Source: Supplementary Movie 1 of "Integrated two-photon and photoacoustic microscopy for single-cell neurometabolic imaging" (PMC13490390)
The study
The authors build a microscope combining two-photon imaging of neuronal calcium with photoacoustic imaging of blood, and use it in the brains of awake, head-fixed GCaMP mice through a cranial window.

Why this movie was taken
It demonstrates dynamic recording without any applied stimulus. Cortex about 100–300 µm below the dura; field 150 × 150 µm. Top left: GCaMP fluorescence (green, FL, brighter when calcium rises) and photoacoustic amplitude (red, PA, haemoglobin), with neurons N1–N7 outlined. Top middle: haemoglobin oxygen saturation (sO2, blue 0% to red 100%), arrows giving flow direction in capillaries C1–C4. Top right: sO2-coloured kymograph of C1–C4 (position across, time down; slanted streaks are moving red blood cells). Below: calcium traces (green), and sO2 (orange) and flow speed (blue) for each capillary, drawn as time advances. Playback pauses briefly (yellow symbol) to show one red blood cell in C1 at successive milliseconds, on a 70–85% sO2 scale. Clock 0 to 193.519 s; scale bars 50 µm, 30 ms in the kymograph.

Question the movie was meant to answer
Can calcium in single neurons and oxygenation and flow in nearby capillaries be followed together, and how does each vary over time?

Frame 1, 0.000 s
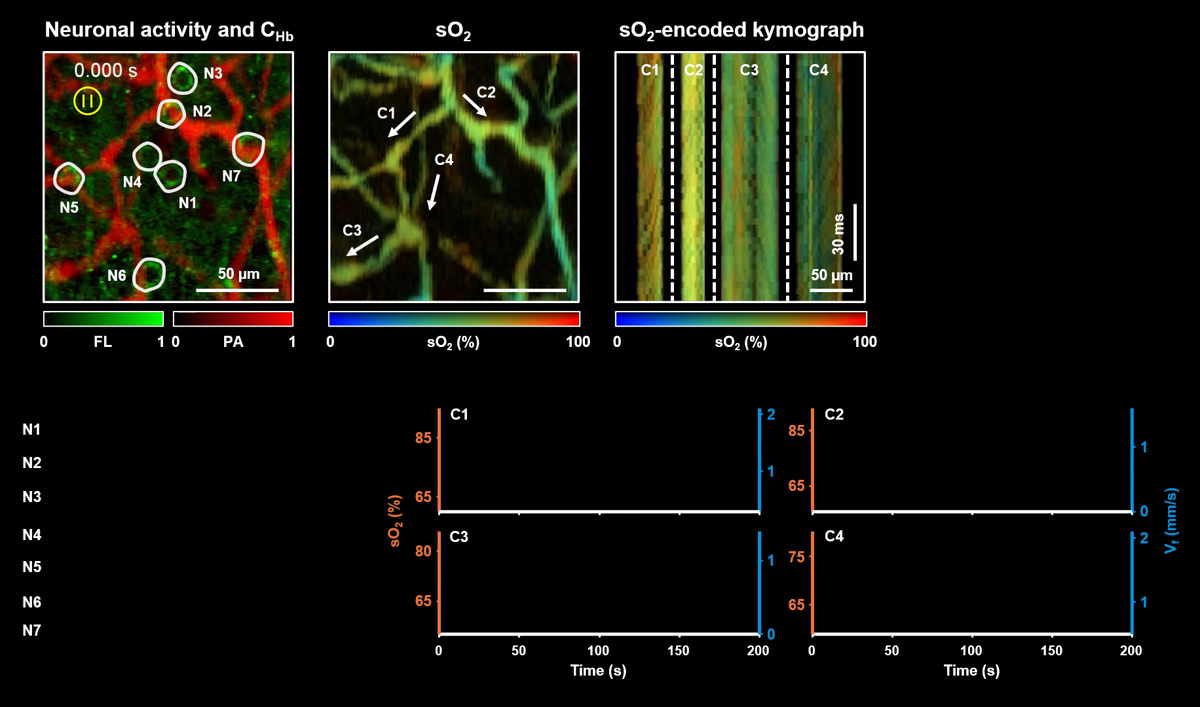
In this patch of awake mouse cortex, neurons share a capillary network that supplies the oxygen they use to restore ion gradients after firing and synaptic input. Calcium entering active neurons brightens GCaMP, while haemoglobin's absorption reveals the red blood cells and how much oxygen they still carry. Capillary sO2 reflects the balance between oxygen delivered by flow and oxygen extracted by tissue. Active neurons and astrocytes can relax arterioles and pericytes over about a second or more, as known from other work, but capillary flow also fluctuates through vasomotion, arousal and red-cell traffic at branches. With no stimulus applied, the recording asks how these variables change spontaneously, cell by cell and vessel by vessel.

At time zero, N1–N7 show modest GCaMP signal over a diffuse neuropil background, with no soma standing out as strongly active; one frame cannot establish their baseline. Blood divides into C1 and C2 at an upper branch. C1 forks, and one thin limb descends to the junction that C3 leaves; C4 runs alongside it to the same junction. Oxygenation is already uneven between vessels, though not among C1–C4, which all carry blood at roughly 61–64%. The vessel continuing from C2 and a short side branch are nearer 46–49%, probably because of different path lengths, extraction and mixing with less saturated blood. Slanted streaks, clearest in C1, show red cells already moving. The traces are still empty, so no coupling can be judged yet.

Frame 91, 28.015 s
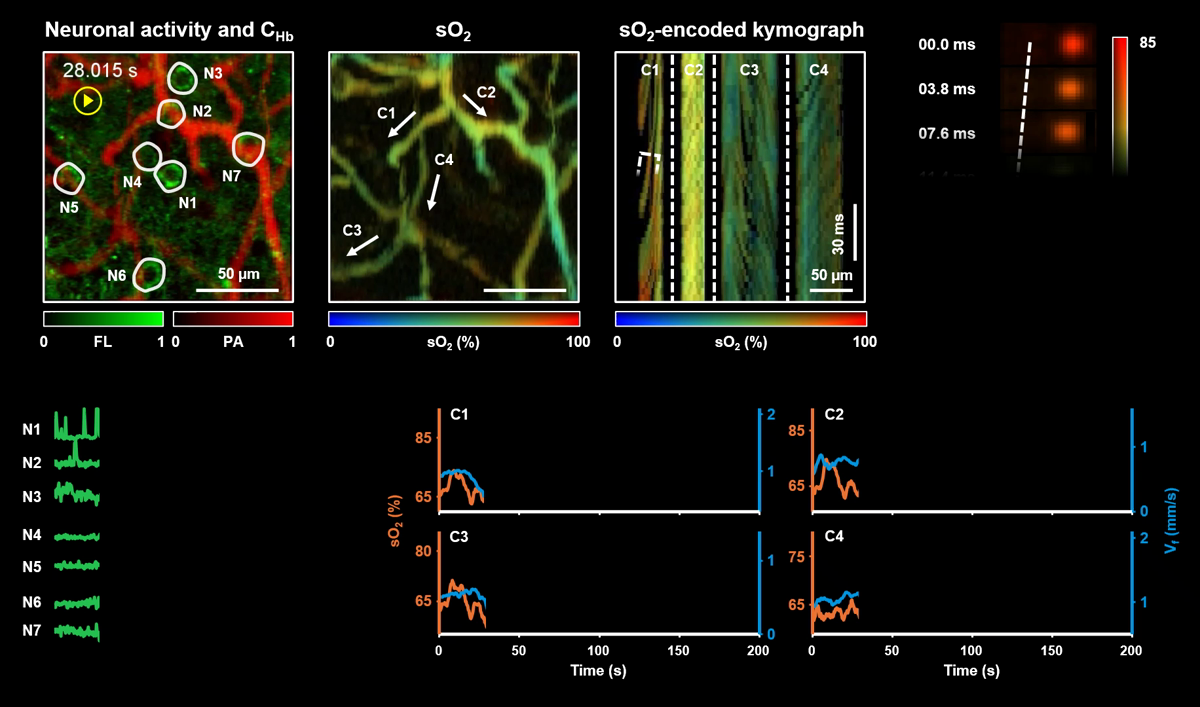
C1–C3 share a spontaneous swing in oxygenation: sO2 climbs to about 70–74% by about 10 s, falls by 20 s, partly recovers, then falls again, while C4 varies little around 62–66%. The vessel upstream and several other capillaries in the field swing with them, so the change probably comes from a supply common to most of this tissue, through vasomotion, arousal or breathing. Flow alone does not explain it, because C2 desaturates while its speed stays near 0.7–0.8 mm/s. Speed in C1 falls from about 1 to 0.6 mm/s. Its streaks separate with dark, probably plasma-filled gaps. Beyond its fork the side limb loses its red cells first, by about 26 s, and the limb toward C3 thins, so fewer red cells are entering this branch, while C4 keeps flowing.

N1 fires several brief calcium transients and N2 one, while N4–N7 stay nearly flat. N1's transients span both the rise and the fall, so no one-to-one coupling is evident.

The tracked red cell in C1, at about 83–84%, is much more saturated than its vessel's average of about 64% and appears to lose oxygen within 7.6 ms, though measurement noise could contribute.

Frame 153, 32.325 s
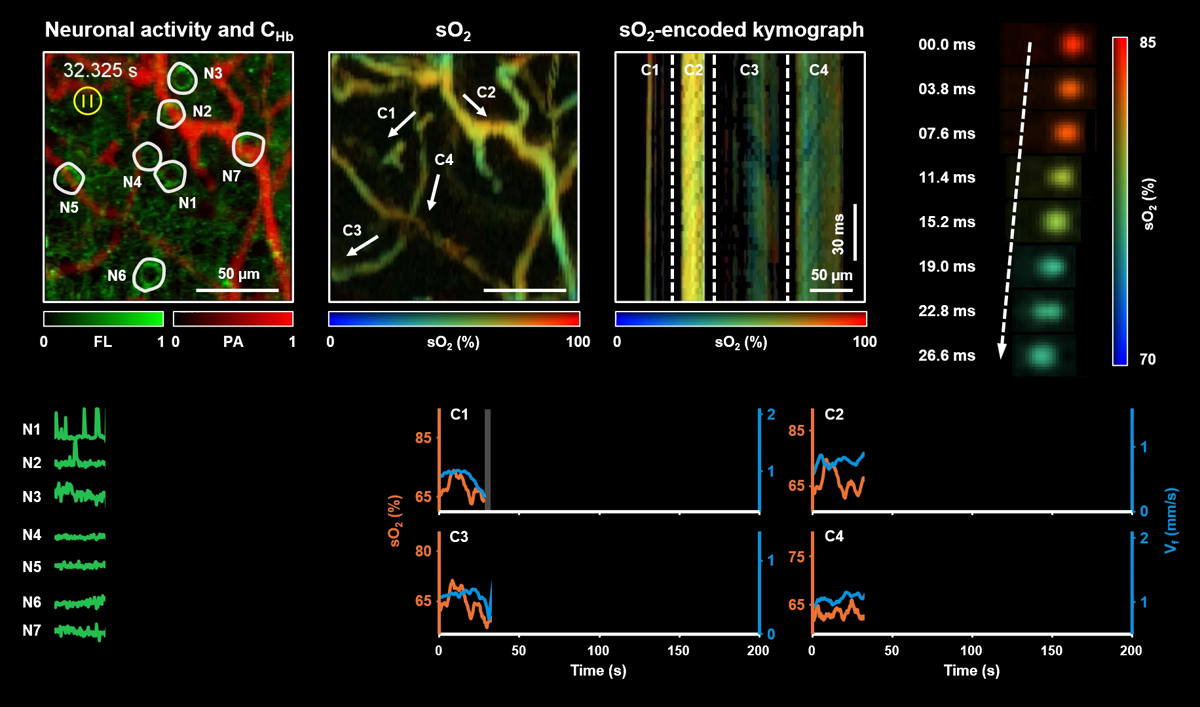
C1 has now stalled: the slowing seen earlier ends with almost no red cells moving through it. Its haemoglobin signal breaks into a few isolated remnants, and its slanted streaks become vertical, meaning stationary cells with long plasma-filled gaps between them; its speed and oxygenation can no longer be measured. The thin limb joining C1 to C3 empties, and by 32 s so do the junction and the branch descending from it. C3 therefore loses most of its red cells and its sO2 reaches the lowest value so far, about 58%, while C2 recovers towards 68%. C3's speed dips sharply and then rebounds, though with so few streaks that estimate is shaky. C2 keeps flowing, with speed nearing 0.9 mm/s, so blood is probably diverted into it at the shared branch. C4 holds near 1.1 mm/s; its blood probably leaves through a capillary that crosses the junction and stays filled. A leukocyte plug or pericyte constriction could cause the stall; neither is visible. N1–N7 stay quiet, so no somatic calcium event in these cells explains it; one unmarked process flashes near 30.6 s, after C1 had already emptied far.

Just before it, the tracked C1 red cell fell from about 84% to 76% in 26.6 ms. That sustained decline supports oxygen unloading over noise alone, although the steps suggest noise still contributes.

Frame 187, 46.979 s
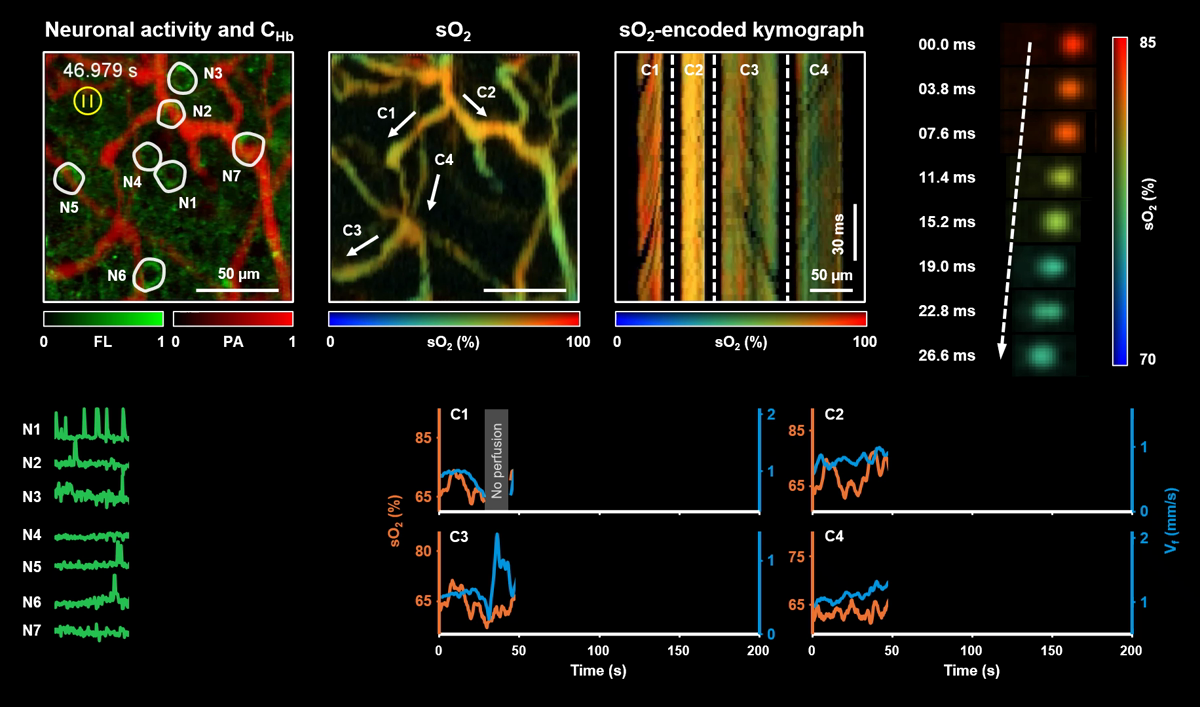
C1 reopens after about 14 s without perfusion, but not in one step. A brief train of red cells passes near 39 s, the vessel empties again from about 40 to 43 s, and slanted streaks then return as C1 refills. This stuttering suits a plug that shifts and lodges again, or a critically narrow inlet, though no leukocyte or pericyte is visible. The returning cells carry about 70% sO2 or more. Upstream supply stayed rich: C2 rises to about 77% near 37–38 s while C1 is blocked, whereas C3 stays near 60–63%.

C3 probably depends on C1 through the thin capillary linking them: the brief train appears in C1, then in the link, then at the junction about a second later. The junction and C3 refill after 43 s and the link follows by 47 s, although C1's other limb is still empty. C3's speed spike to about 1.2 mm/s near 36 s comes when few cells were present and may be unreliable. C2 and C4 keep flowing, with C4 speeding up to about 1.3 mm/s.

N1 fires strongly at about 33 s, in mid-stall, with no reopening for several seconds. N6 and N5 show calcium transients near 38–40 s, then N3 and N1 near 43 s. This clustering around reopening could reflect local coupling or shared arousal, but a single coincidence cannot show causation, and N1's earlier event argues against a simple link.

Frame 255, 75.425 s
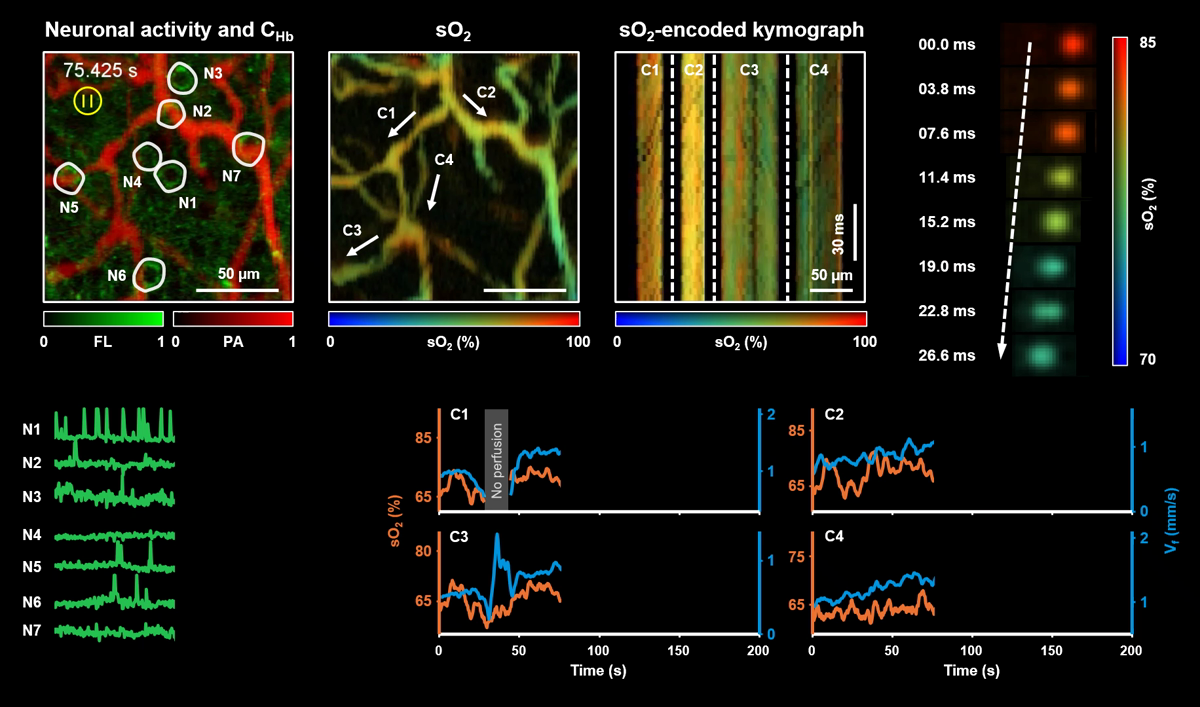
C1 is now stably reperfused and runs faster than before the stall: speed climbs to about 1.3 mm/s within roughly 10 s of reopening and stays there, with closely spaced, tilted red-cell streaks. Its side limb, the first part to empty, is the last to refill, near 49 s. C3 rises with C1 from about 0.7 to nearly 1 mm/s, and red cells now fill the thin limb from C1 to the C3 junction, supporting the idea that C1 helps feed C3.

C2 slows slightly, from about 0.9 to 0.8 mm/s by 54 s, while C1 accelerates. That suits some blood returning from C2 to C1 at their branch, though the change is no larger than C2's other fluctuations. Redistribution cannot be the whole story, because C2 then speeds up past 1 mm/s with C1 still fast, and C4 reaches about 1.4 mm/s; upstream supply probably rose, through arteriole dilation or arousal. Oxygenation does not track speed: C1–C3 reach about 70–74% sO2, then slip by 75 s while flow stays high, suggesting changed extraction or less saturated incoming blood.

N1 bursts near 53–57 s and fires again later, N6 is active from about 52 s, and N5 flashes near 60 s. C4's climb began well before these events, so they did not start it.

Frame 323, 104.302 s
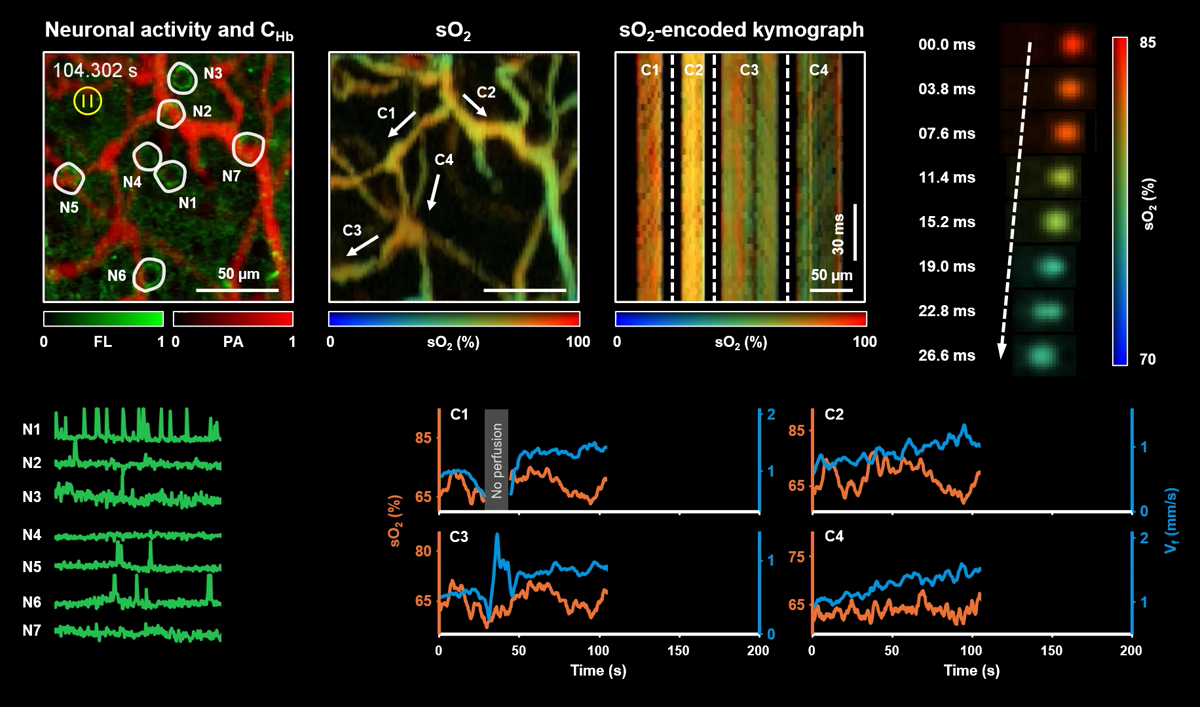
The blood supplying this tissue goes through another slow, shared oxygenation swing, this time without losing perfusion. From about 75 s, sO2 falls to roughly 63% in C1, 60% in C2 and 61% in C3 near 95 s, then recovers to about 68–71% within 10 s. The dip also appears in the vessel upstream of C1 and C2 and in several other capillaries across the field. C4 joins in weakly, slipping to about 61–62% near 90–94 s and returning to about 67%. So widespread a dip points to less saturated incoming blood shared by much of this network; a fall in arterial oxygen cannot be excluded, and greater upstream extraction could contribute. In other work on awake mice, respiration is a major factor affecting brain oxygenation [PMC8282088].

Slow flow is not the cause: C1 and C4 keep speeding up, to about 1.5 and 1.6 mm/s, and C2 peaks near 1.3 mm/s at its oxygen minimum, then slows as sO2 rises. Faster transit may be a response to low oxygen or share its cause.

N1 fires alone near 83 s; N6 and then N1 fire around 97–100 s, after recovery begins. An unmarked cell at the tissue edge flashes near 77 and 95.5 s, after the fall had started, so none of these events triggered it.

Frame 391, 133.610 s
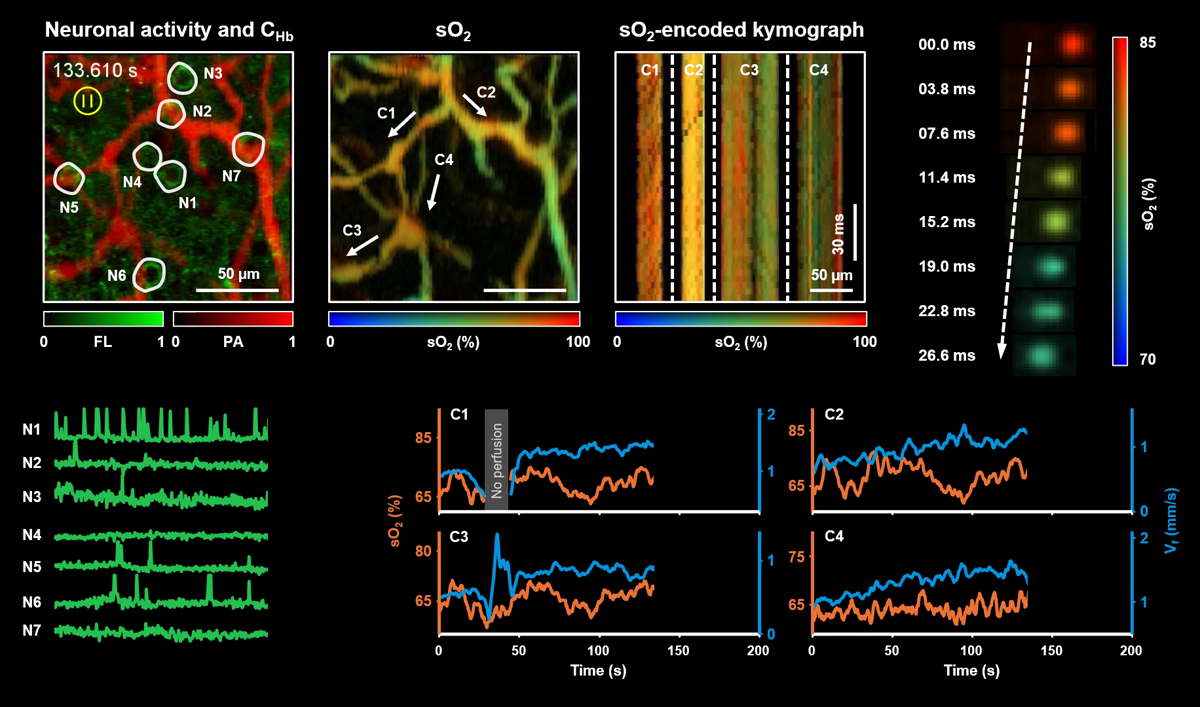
The capillary network stays stably perfused after C1's reopening, and oxygenation in C1–C3 continues its recovery in smaller waves, peaking near 75% in C1 and C2 and 70% in C3 around 126–128 s before slipping back to about 68–72%. Speed has levelled off at about 1.4–1.5 mm/s in C1, but the other vessels drift separately: C3 dips below 0.8 mm/s near 119 s and returns to 0.9, C4 peaks at 1.6 near 124 s and falls back to about 1.4, and C2, after slowing, climbs again to about 1.25 mm/s.

In C2, speed and oxygenation rise together from about 118 to 128 s, whereas during the earlier dip they moved in opposite directions; oxygenation then falls while speed stays high. This weakens the idea that faster flow simply answers low oxygen; incoming saturation and extraction probably vary partly independently of speed. C4 fluctuates within about 63–67%, only weakly tied to the others here, consistent with a partly separate supply. A dark slanted gap crossing C2 is probably plasma between moving red cells, not a stall.

N1 fires near 107 and 126 s; N6 fires near 122 s with a small N5 transient. The N6 and N5 events fall close to C4's brief speed peak, but C4 had begun rising before them. Distant or neuropil activity could still contribute.

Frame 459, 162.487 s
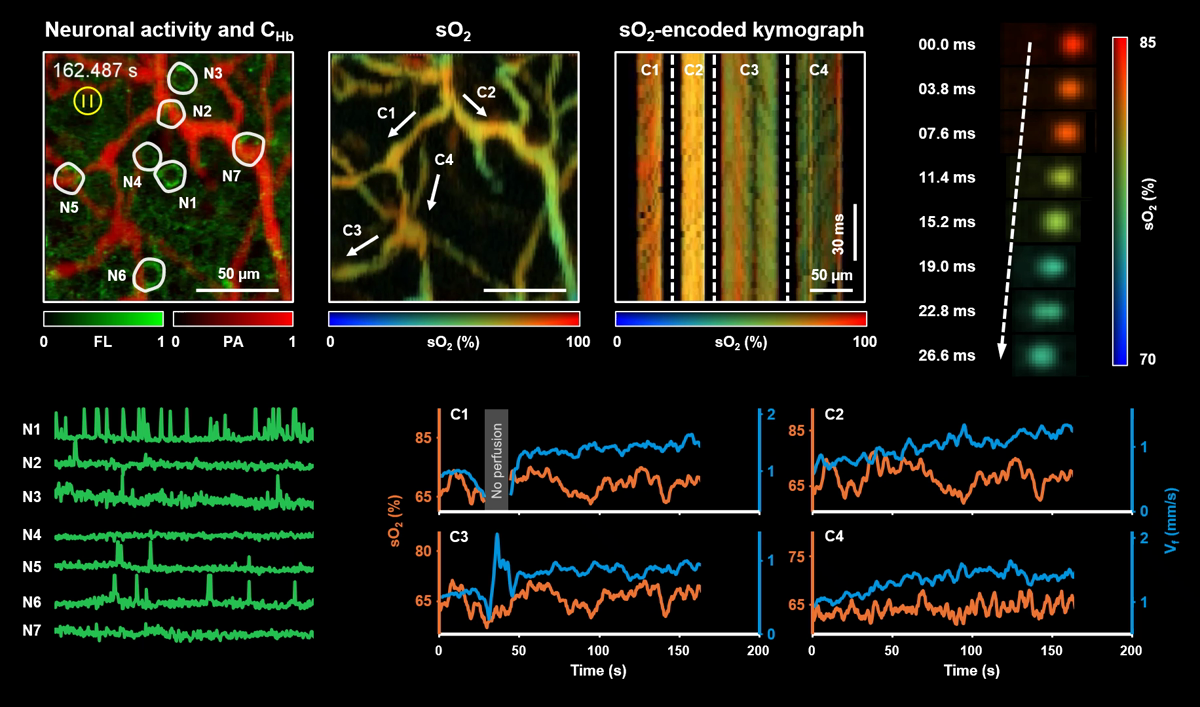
The blood supplying this tissue goes through a third shared desaturation, faster than the last. From about 136 s, sO2 falls to roughly 64% in C1, 61% in C2 and 62% in C3 near 142 s, returns most of the way by 148 s, and reaches about 69–71% by the end. The parent branch and several other capillaries lose saturation too, and C4 dips at the same moment, from about 67 to 63%, a smaller change than in C1–C3. That again points to less saturated inflow shared across the network, or to upstream extraction. Perfusion never fails: red-cell streaks persist, C3 holds near 0.9–1 mm/s, and C1 later reaches about 1.6 mm/s as oxygenation recovers.

This time the dip overlaps neuronal activity. N1 fires its densest burst at about 134–145 s, its soma brightening visibly, and N3 fires near 141 s; N1 and N6 fire together near 151 s, after recovery, without another dip of that size. Higher local oxygen use could contribute, but one neuron is unlikely to desaturate several branches and their feeder. Wider network activity or arousal is more plausible, and the earlier dips lacked such a burst.

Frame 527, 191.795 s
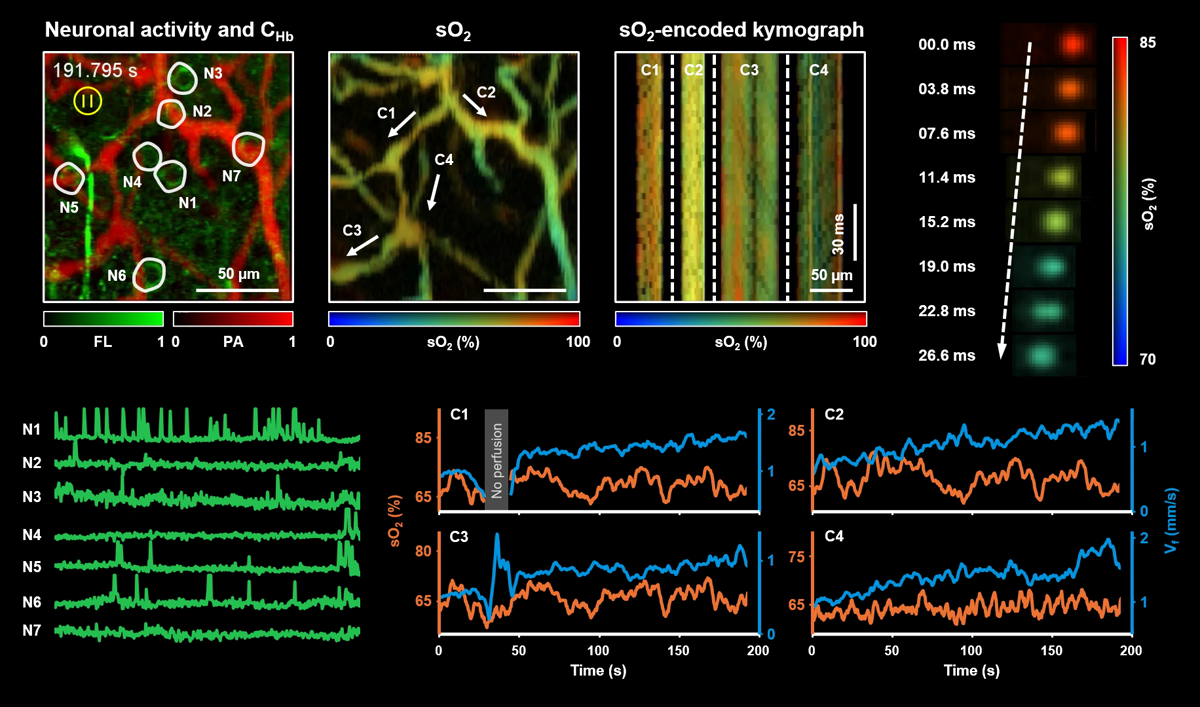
Neurons that were mostly quiet become active together, as the fastest flow of the recording passes through C4. An unmarked neuron at the tissue edge beside N6 lights up, with its processes, near 169 s and again near 178–179 s. N5 begins a cluster of large calcium transients near 180 s, with its dendrites visible, N4 fires strongly for the first time near 184–186 s, and smaller rises appear in N2, N3 and N6, while N1 stays silent after about 167 s. A long, thin process beside N5, probably a dendrite lying in the plane, fills with calcium at 188 s and again by 192 s. N5's soma is dim both times, so the process may belong to another cell. Shared timing suggests wider network activity or arousal, though tissue motion could add to the smaller rises.

C4 climbs from about 1.4 to 1.8 mm/s near 163–168 s, before these events, then peaks near 1.9–2 mm/s around 184–185 s and drops back towards 1.5. C3 peaks at about 1.2 mm/s some 3–4 s after C4. The N4–N5 cluster therefore cannot have started the surge, but could have contributed to its second step; unseen cells could have acted earlier.

C1–C3 lose oxygen again after about 168 s and recover only partly, and C4 follows with a smaller fall, while C1 and C2 stay fast, so speed and saturation still vary separately.

